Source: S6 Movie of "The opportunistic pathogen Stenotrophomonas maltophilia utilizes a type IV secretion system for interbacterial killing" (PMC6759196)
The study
The authors examine the role of a chromosomal type IV secretion system (T4SS), a protein transporter in the cell envelope, when the opportunistic pathogen S. maltophilia K279a meets other bacteria. They mix strains with and without a working T4SS and film single cells.

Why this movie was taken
It is one of a set pairing S. maltophilia with the plant pathogen Xanthomonas citri. Here wild-type S. maltophilia (working T4SS, no fluorescent label) is mixed with X. citri ΔvirB-GFP, in which all chromosomal virB genes are replaced by GFP under the virB7 promoter, so it has no working T4SS. Green marks X. citri; the unlabelled dark rods are S. maltophilia. Single panel, phase contrast with GFP overlay, cells pressed between an agar slab and a cover glass, 28 °C. One image every 15 min, clock in hours:minutes, 00:00 to 03:45. Scale bar 5 µm. White arrows were added by the authors.

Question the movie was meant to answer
What happens to the cells of each species over time, and does it depend on whether they touch the other species?

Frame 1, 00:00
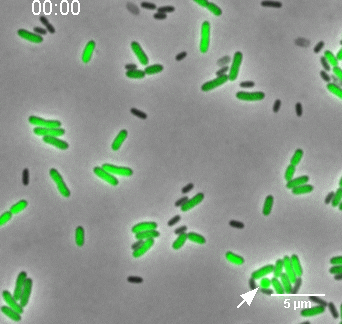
Two rod-shaped Gram-negative bacteria share a surface here, held together so that neighbours stay pressed envelope to envelope. *S. maltophilia*, the shorter unlabelled rods, carries a working T4SS, a channel spanning both membranes. In related *Xanthomonas*, this machine passes toxic effectors into touching bacteria, including enzymes that cut peptidoglycan or membrane lipids, while immunity proteins protect the producer. The longer *X. citri* cells lack that machine; their GFP reports virB7 promoter activity and, being cytoplasmic, should escape if the envelope bursts. The experiment probes whether *S. maltophilia* harms *X. citri* and whether harm requires contact; *X. citri* cells touching only kin, or nothing, are the built-in comparison.

Most *X. citri* are still intact: smooth, GFP-filled rods, singly, in kin groups or beside *S. maltophilia*. The arrowed *X. citri* cell, however, is already a bright sphere in a cluster bordered by *S. maltophilia*. Rounding suggests its peptidoglycan no longer holds the rod shape, while retained GFP means its membrane has not yet burst. Contact during mixing, before filming, could explain this, but one frame cannot show cause. A few pale, GFP-free ghosts are probably cells that have already lysed; their species is uncertain. Most *S. maltophilia* are dense and rod-shaped.

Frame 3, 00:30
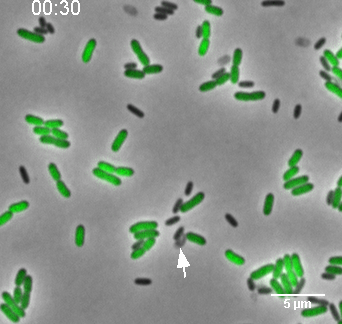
*X. citri* cells are now lysing where they touch *S. maltophilia*. The rounded cell burst by 00:15, its GFP gone and only faint debris left, which supports the earlier reading of a failing wall. The newly arrowed cell was still a GFP-filled rod against an *S. maltophilia* at 00:15, but by 00:30 it is a pale ghost, so its envelope opened within 15 min and its cytoplasm escaped. Any rounding stage was too brief to catch. The adjoining *X. citri* and the *S. maltophilia* at its side stay intact, as expected if a T4SS effector acted on one touching target, though effector transfer itself is not visible.

Away from *S. maltophilia*, *X. citri* divide in kin groups and alone, so the medium supports growth. Contact is not instantly lethal: touching *X. citri* also divide, perhaps because successful delivery is infrequent. GFP dims even in isolated, intact cells, probably from bleaching, so only abrupt loss with a ghost marks lysis.

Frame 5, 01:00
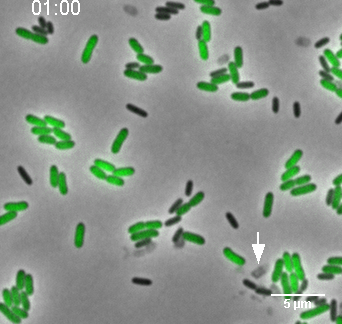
*S. maltophilia* keeps killing *X. citri* one contact at a time. By 00:45 the constricted *X. citri* pair lying along a single *S. maltophilia* has lost its GFP and left only ghosts. Both halves went within the same 15 min, perhaps because they still shared cytoplasm. In the large mixed cluster, an *X. citri* at the *S. maltophilia* border also lyses by 00:45, and a bigger one, still full of GFP then, is an arrowed ghost by 01:00.

Close kin of the victims survive, and one beside the lysed pair divides, so neither *X. citri* lysate nor a freely spreading toxin seems enough to kill. This fits local effector delivery, which remains unseen. No rounded stage was caught, so the route to bursting stays open. Contact still does not guarantee death, as another *X. citri* divides against *S. maltophilia*.

*X. citri* away from *S. maltophilia* grow and divide without visible lysis. The *S. maltophilia* beside the victims stay dense and rod-shaped.

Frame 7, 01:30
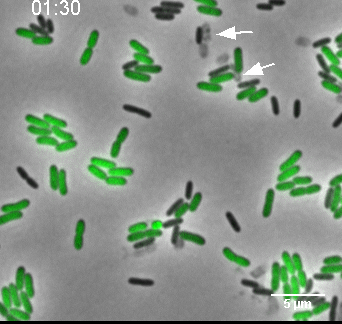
*S. maltophilia* now kills touching *X. citri* by what look like two visible courses. In the central cluster, one half of a just-divided *X. citri*, end-on to an *S. maltophilia*, shortens from about 1.6 to 1.0 µm by 01:15, its GFP bright and patchy, and is nearly round and still GFP-filled at 01:30, while its sibling stays a rod. This catches the rounded stage missed in recent deaths: the wall has probably lost its shape-holding strength while the inner membrane still holds. The brightness probably reflects GFP packed into a thicker, smaller outline rather than new expression.

Elsewhere, lysis is quick. Of two sibling *X. citri* beside a single *S. maltophilia*, the one touching it only near its pole is a ghost by 01:15, and the one pressed along its side only by 01:30. That suggests separate hits, and that the larger contact need not be hit first. Another, wedged between two *S. maltophilia*, collapses to debris by 01:30 while adjoining kin stay intact. At the field edge, a daughter of an *X. citri* bordering *S. maltophilia* also seems to empty by 01:15, though it lies mostly out of view. Different effectors or doses could explain the two courses.

An isolated *X. citri* divides and others constrict, without visible lysis; the *S. maltophilia* attackers remain dense rods.

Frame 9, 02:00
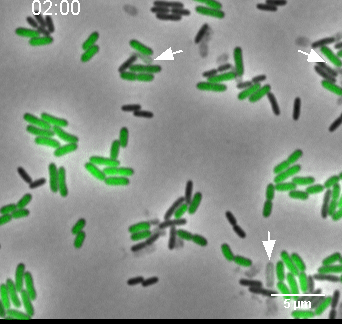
*S. maltophilia* keeps lysing single *X. citri* neighbours, and two of these deaths show different envelope failures. The rounded *X. citri* in the central cluster still held its GFP at 01:45 but is only pale remains by 02:00. Its membrane therefore held for at least 30 min after the wall lost its rod shape. In contrast, an *X. citri* at the edge of a kin group, one end against *S. maltophilia*, goes from GFP-filled rod at 01:45 to empty but full-length rod by 02:00. Its wall probably still held shape when its membranes opened.

In the central cluster, one half of a constricted *X. citri* lysed by 01:45 while the other kept its GFP, so their cytoplasms had probably already separated. By 02:00 another arrowed *X. citri*, touched by the pole of an *S. maltophilia*, is a ghost. In the cluster at the field edge two *X. citri* beside *S. maltophilia*, only one of them arrowed, lose their GFP in the same 15 min, though the edge cuts off part of each.

Isolated *X. citri* divide without visible lysis. *S. maltophilia* divides too, both alone and beside prey, so the damage remains one-sided.

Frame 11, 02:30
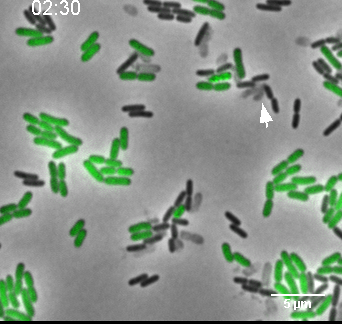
*S. maltophilia* lyses five more *X. citri* neighbours, and three victims or likely victims now shrink before any burst. In an *X. citri* pair between *S. maltophilia*, one cell is debris by 02:15 while its sibling has become shorter, with bright, patchy GFP; by 02:30 the sibling is a ghost too. A neighbouring *X. citri* against other *S. maltophilia* is patchy and about a quarter shorter at 02:30, so it may be dying. In the central cluster, a short *X. citri* flanked by *S. maltophilia* shrinks by about a fifth from 02:00 to 02:30 as its GFP brightens, when a healthy rod would lengthen. Patchiness could mean the inner membrane is failing and the cytoplasm is shrinking unevenly inside the wall, though lost phase density could also brighten the overlay.

In the central cluster, both halves of a constricted *X. citri* empty by 02:15, although only the inner half clearly touched *S. maltophilia*. This fits a single hit spreading through shared cytoplasm. Two others, including one beside it, leave nearly full-length ghosts, so their walls probably outlasted their membranes.

*S. maltophilia* divides right beside its victims, and *X. citri* in kin groups away from it keep dividing without visible lysis.

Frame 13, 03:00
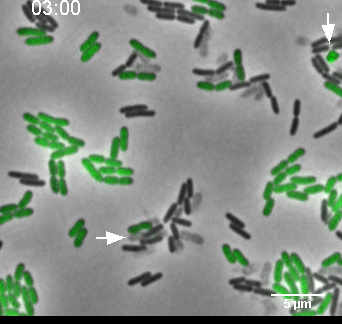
*S. maltophilia* keeps lysing touching *X. citri*, and this interval links shortening to rounding in one victim. In the cluster at the field's edge, an *X. citri* hemmed in by several *S. maltophilia* is a rod about 2.5 µm long at 02:30, slightly shorter by 02:45 and a compact, bright body near 1 µm by 03:00. Its wall therefore seems to lose rod shape over 15-30 min while its membrane still holds GFP; cutting of peptidoglycan by an effector would fit, but is not visible.

The patchy *X. citri* from 02:30 is a ghost by 02:45, supporting patchiness as a late, pre-lytic state. In the central cluster, the *X. citri* that was already shrinking is a plump oval at 02:45 and gone by 03:00, and one of the two side-by-side *X. citri* empties by 03:00 while its kin keeps its GFP. Another empties beside *S. maltophilia* near the large kin group by 02:45. At the opposite end of a large kin group, the one *X. citri* lying along an *S. maltophilia* is reduced to faint debris by 03:00 while its kin stay full, so even a mostly kin group loses the cell at the contact.

*X. citri* in a kin group divides without visible lysis, while an *S. maltophilia* next to ghosts divides too.

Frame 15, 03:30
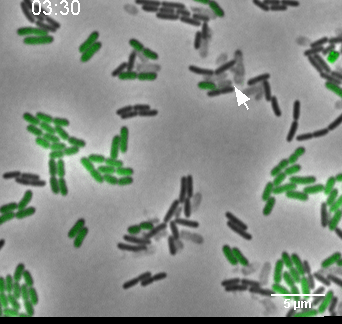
*S. maltophilia* lyses *X. citri* on two more fronts, the second with three deaths close together. Near the top edge, what looks like a whole pair of *X. citri* bordering an *S. maltophilia* cluster is a ghost by 03:15, while kin just behind keep their GFP. By 03:30, both halves of a constricted *X. citri* and a cell beside it empty within the same 15 min. One *S. maltophilia* had touched both the constricted cell and its neighbour, but the pole of a second lay against the upper half of the constricted cell, so the number of hits and attackers is open. Shared cytoplasm or two separate hits could explain why both halves died together. The neighbour's sibling stays full, and the elongated ghosts suggest walls that outlasted their membranes.

The compact *X. citri* still holds GFP at 03:30, though patchily, so its inner membrane has not yet burst.

Touching is still not immediately lethal: in the small cluster that already holds two ghosts, an *X. citri* touched by the pole of an *S. maltophilia* divides. Isolated *X. citri* pairs and kin groups show no lysis, while *S. maltophilia* away from prey also divides.

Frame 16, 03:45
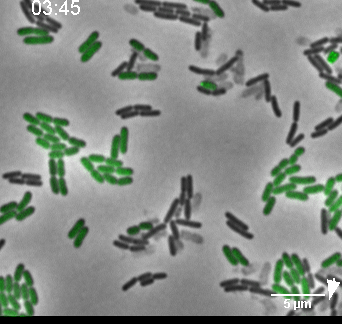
*S. maltophilia* is still killing touching *X. citri* when the movie ends. In the mixed cluster at the lower corner, the arrowed *X. citri* loses its GFP within these 15 min, and another below it also appears to empty, though the crowding makes individual fates less certain. The sibling spared in the last triple death keeps its length of about 1.5 µm, but its GFP turns brighter and gathers toward one pole while the GFP of other cells dims, and *S. maltophilia* lie along its side. This resembles the earlier patchy, pre-lytic state without the shortening, so it may be dying too, although its burst is not seen. The compact *X. citri* still holds its GFP after 45 min, so rounding can long precede lysis.

*S. maltophilia* chains separate and fold side by side, while isolated and kin-only *X. citri* stay intact. Over the movie, visible killing is one-sided and local, and contact raises risk without guaranteeing death. That fits T4SS effector delivery, but proving T4SS dependence requires the T4SS-deficient *S. maltophilia* comparison.

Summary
*S. maltophilia* carries a T4SS that kills other bacteria on contact, with a putative lipase and a putative peptidoglycan hydrolase among its effectors (PMC8262851, PMC11253643). *X. citri* here lacks the machine, and loss of its cytoplasmic GFP, leaving a pale ghost, reports that its envelope has opened. At 00:00 most *X. citri* are intact rods, but one beside *S. maltophilia* is already a bright sphere, and it bursts by 00:15. From then to 03:45 roughly 30 *X. citri* cells or half-divided halves empty in mixed groups, singly or in small sets, often while adjoining kin stay full. Some become empty rods of nearly full length, as at 02:00, so their walls probably outlasted their membranes. Others shorten or round first: one held GFP for at least 30 min before bursting by 02:00, another shrank for about 45 min before vanishing by 03:00, and a third is still compact and bright at 03:45. This suggests wall damage ahead of membrane failure, perhaps by a peptidoglycan-cutting effector. *S. maltophilia* meanwhile divides, including beside its victims, and *X. citri* away from it also multiply.

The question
The movie shows clearly that the outcome differs between species and that *X. citri* death goes with touching *S. maltophilia*. Ghosts appear at mixed borders (01:00, 02:00, 03:00), while isolated *X. citri* and kin-only groups divide without visible lysis through 03:45. *S. maltophilia* shows no visible lysis in either setting. Contact raises risk but does not guarantee death. In one constricted *X. citri*, the half without clear contact also emptied, probably through shared cytoplasm. Pale ghosts present at 00:00 have no known history. Effector transfer is invisible and this movie alone does not test the T4SS. The companion movie with *S. maltophilia* ΔvirD4, whose T4SS does not work, does: many *X. citri* of the same strain lie against *S. maltophilia* for 04:30 and both keep dividing. The one clear GFP loss found there was in an *X. citri* touching only kin, so cells occasionally empty on their own, but far too rarely to explain the deaths here.

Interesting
1. Some *X. citri* survive prolonged contact. At least one lineage, in a small group near the corner under the clock, lies against *S. maltophilia* at 00:00, divides, and is intact at 03:45. Delivery may be rare, need a particular contact site, or be countered by repair. In one sibling pair the cell touching only near its pole died before the one pressed along the attacker's side (01:15, 01:30). Survival is certain, its cause unknown. Label T4SS components and envelope-stress reporters, then relate contact time and position to death.

2. *X. citri* dies by different courses: rounding with retained GFP, patchy shortening, or abrupt emptying at near-full length. Different effectors or doses could attack wall and membranes separately. In support, *X. citri* lacking the immunity protein for its own lysozyme-like effector also forms round cells (PMC10933484). The spontaneous kin-only loss in the companion movie kept its rod shape, so that shape alone does not identify T4SS attack. The shapes are clear, but the mechanism is a guess. Film at seconds to minutes with wall, membrane and voltage dyes, using single-effector deletion mutants.

3. Constricted *X. citri* sometimes lose both halves in the same 15 min (00:45, 02:15, 03:30), whereas others change one at a time (01:15, 01:45). Late division may leave daughters sharing one fate until their cytoplasms separate. I am moderately confident, since separate hits are possible. Photobleach GFP in one half to test for exchange before lysis.

